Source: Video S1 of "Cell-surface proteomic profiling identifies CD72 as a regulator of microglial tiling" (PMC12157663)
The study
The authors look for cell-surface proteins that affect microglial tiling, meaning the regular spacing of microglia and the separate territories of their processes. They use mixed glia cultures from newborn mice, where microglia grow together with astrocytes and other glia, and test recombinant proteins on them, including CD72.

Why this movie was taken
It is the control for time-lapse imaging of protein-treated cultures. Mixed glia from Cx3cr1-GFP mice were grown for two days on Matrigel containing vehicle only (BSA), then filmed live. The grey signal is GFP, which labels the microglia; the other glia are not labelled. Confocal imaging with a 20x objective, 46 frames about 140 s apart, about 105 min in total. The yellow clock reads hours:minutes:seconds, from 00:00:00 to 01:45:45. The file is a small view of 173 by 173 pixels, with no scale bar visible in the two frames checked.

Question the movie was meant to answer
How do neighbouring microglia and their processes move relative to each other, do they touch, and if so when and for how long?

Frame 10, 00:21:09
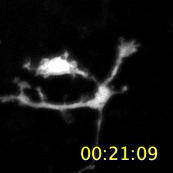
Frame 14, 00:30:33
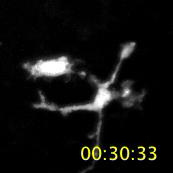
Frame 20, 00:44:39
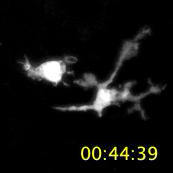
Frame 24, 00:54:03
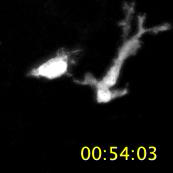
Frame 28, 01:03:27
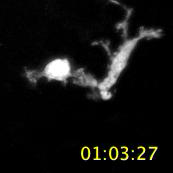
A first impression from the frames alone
Sheets turn into branches: broad faint lamellae appear to narrow into thin processes at several sites. Seen: a faint sheet bulges from the middle of the long process at 21:09, spreads by 23:30, is a forked process by 25:51 and is lost by 30:33. The far-side lamella of 30:33-35:15 becomes a branched process by 42:18-44:39. The veil below the border strand at 01:05:48-01:08:09 is a ragged process at 01:10:30 and a thin straight one by 01:15:12. Three sites share the same order, sheet then branch, over a few minutes to about 15 minutes. Inference: local collapse of the sheet between surviving ribs could create new branches. The side branch over the gap starts instead as a thin forked bud, so this cell may have two branching modes. The notes describe the single events but not the shared sequence.

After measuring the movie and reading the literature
Microglial sheets shrink in place into branches
In one cultured microglial cell, three of five broad faint sheets measured became narrower processes inside their own outline within minutes, but only one of these stayed thin for long, and whether the sheet itself makes the branch could not be tested.

The decisive tests could not be run. With one GFP channel and a frame every 141 s, the movie cannot show whether a branch was already hidden in a sheet, and the one other movie gives no clear repeat. What follows holds for one cell.

Microglia survey their surroundings by remaking their processes. Five broad faint sheets were examined on the ramified control cell. Three narrowed on a cut line: below the long process (12 to 7 px in one frame, forked), at the lower-left veil (12.2 to 3.0 px, frames 30-34), and at a right-hand sheet that the first reader did not list (16 to 5.5 px, frames 32-36). Only the lower-left one stayed thin for long; the first was lost two frames after it forked, and the right-hand one widened again at frame 37. At these three sites 0.62-0.97 of the branch lay in the earlier sheet outline, against 0.07-0.31 for rotated shapes. A neighbouring process was thin from its first frames and grew out of its old outline (0.43-0.54), so the measurement separates the two forms.

Several results weaken the claim. The far-side sheet came after a stalk, so it is not sheet-first, and the sheet before it did not narrow on the cut line. Below the long process the fixed-level width barely fell and total signal rose, so condensation alone does not explain it. With only the first two veil frames, 0.53-0.73 of the lower-left branch lies inside, so it also grew. Thin processes turn back into sheets.

The likeliest reading is lamellipodial cycling: most of a sheet withdraws or condenses, and the remainder is a process. This is inference, at about 60%. A hidden branch or a sheet turning edge-on remains possible. Collapse between ribs, and two separate branching mechanisms, are untested. Clipped background is an unlikely cause, because containment is similar at a low threshold.

The paper uses the movie to score contact between neighbours. Figure 4E prints this cell, forked process included, without comment on how it formed; Figure 3 counts branches in fixed cells.

In hippocampal neurons, branches from sheets and from filopodia are already distinguished, and those from sheets collapse sooner. New here is only the cell type, in which my searches found no report. The neuronal stability rule is not supported in this cell: one sheet-derived branch lasted at least as long as the thin-first ones.

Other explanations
1. A thin branch already lay in or under the sheet and the sheet only withdrew: about 15%. For: projection and 141 s sampling cannot exclude it. Against: no core brighter than 32 at A in frame 11, then 70 at the same place. The rotation test does not separate this from the favoured account.
2. Sheet folding edge-on or moving in z: about 15%. For: would brighten and narrow the image; the rise in A's line signal fits it. The time-lapse Methods do not state z handling; the 13 um projection is stated for the screen and longitudinal imaging. Against: forked arms at A, and C stays thin for many frames.
3. Sheet withdrew and an independent branch grew: about 8%. For: C 0.53-0.73 in the frame 29-30 veil. Against: frame-to-frame continuity; 0.94-0.97 containment at D.
4. Display clipping or fading: about 2%. For: background clips to 0. Against: containment similar at threshold 8, and dim sheets are still seen at frames 31-34.

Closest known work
Nearest: PMC8714070 (opened by passages), mouse hippocampal neurons: branches classed by precursor as filopodia, sheet-like lamellipodia, mixed or growth cone splitting, lamellipodial ones collapsing sooner (HR 4.6). Same: sheet-first and thin-first branches in one cell type. Differs: neurons, 24 h at 10 min intervals, large numbers. What is left as new: the sequence in a microglial cell over minutes, 3 of 5 sites in 1 cell.
PMC6427835 (opened by passages): microglial lamellipodia and filopodia extend and retract during phagocytosis; no sheet-to-branch sequence in the passages read.
PMC12402336 (opened by passages): macrophage dendrite-like pseudopods, distinguished from lamellipodia.
PMC2538570 and PMC3914813 (not opened, abstract openings only): lamellipodial networks turning into bundles in vitro; transient lamellipodia.

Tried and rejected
Region masks that mixed in the shaft and a failed script were replaced by polygons. Mean width (area/length) was rejected because masks merge. B distal (FWHM 4.8, 5.8, 6.2, 10.2, 8.8, 5.0, 11.2 in frames 15-21) and E do not narrow steadily; B's lower arm does (8.2 to 3.5, frames 18-20), but it is not sheet-first. The rCD72 lower pair, counted as a repeat in my first draft, is withdrawn because the processes were partly there before. The lifetime comparison was dropped: C goes against it. The rotation test is weak, since it shows colocation only and the base points were hand-chosen. Literature searches for microglia did not return this sequence.

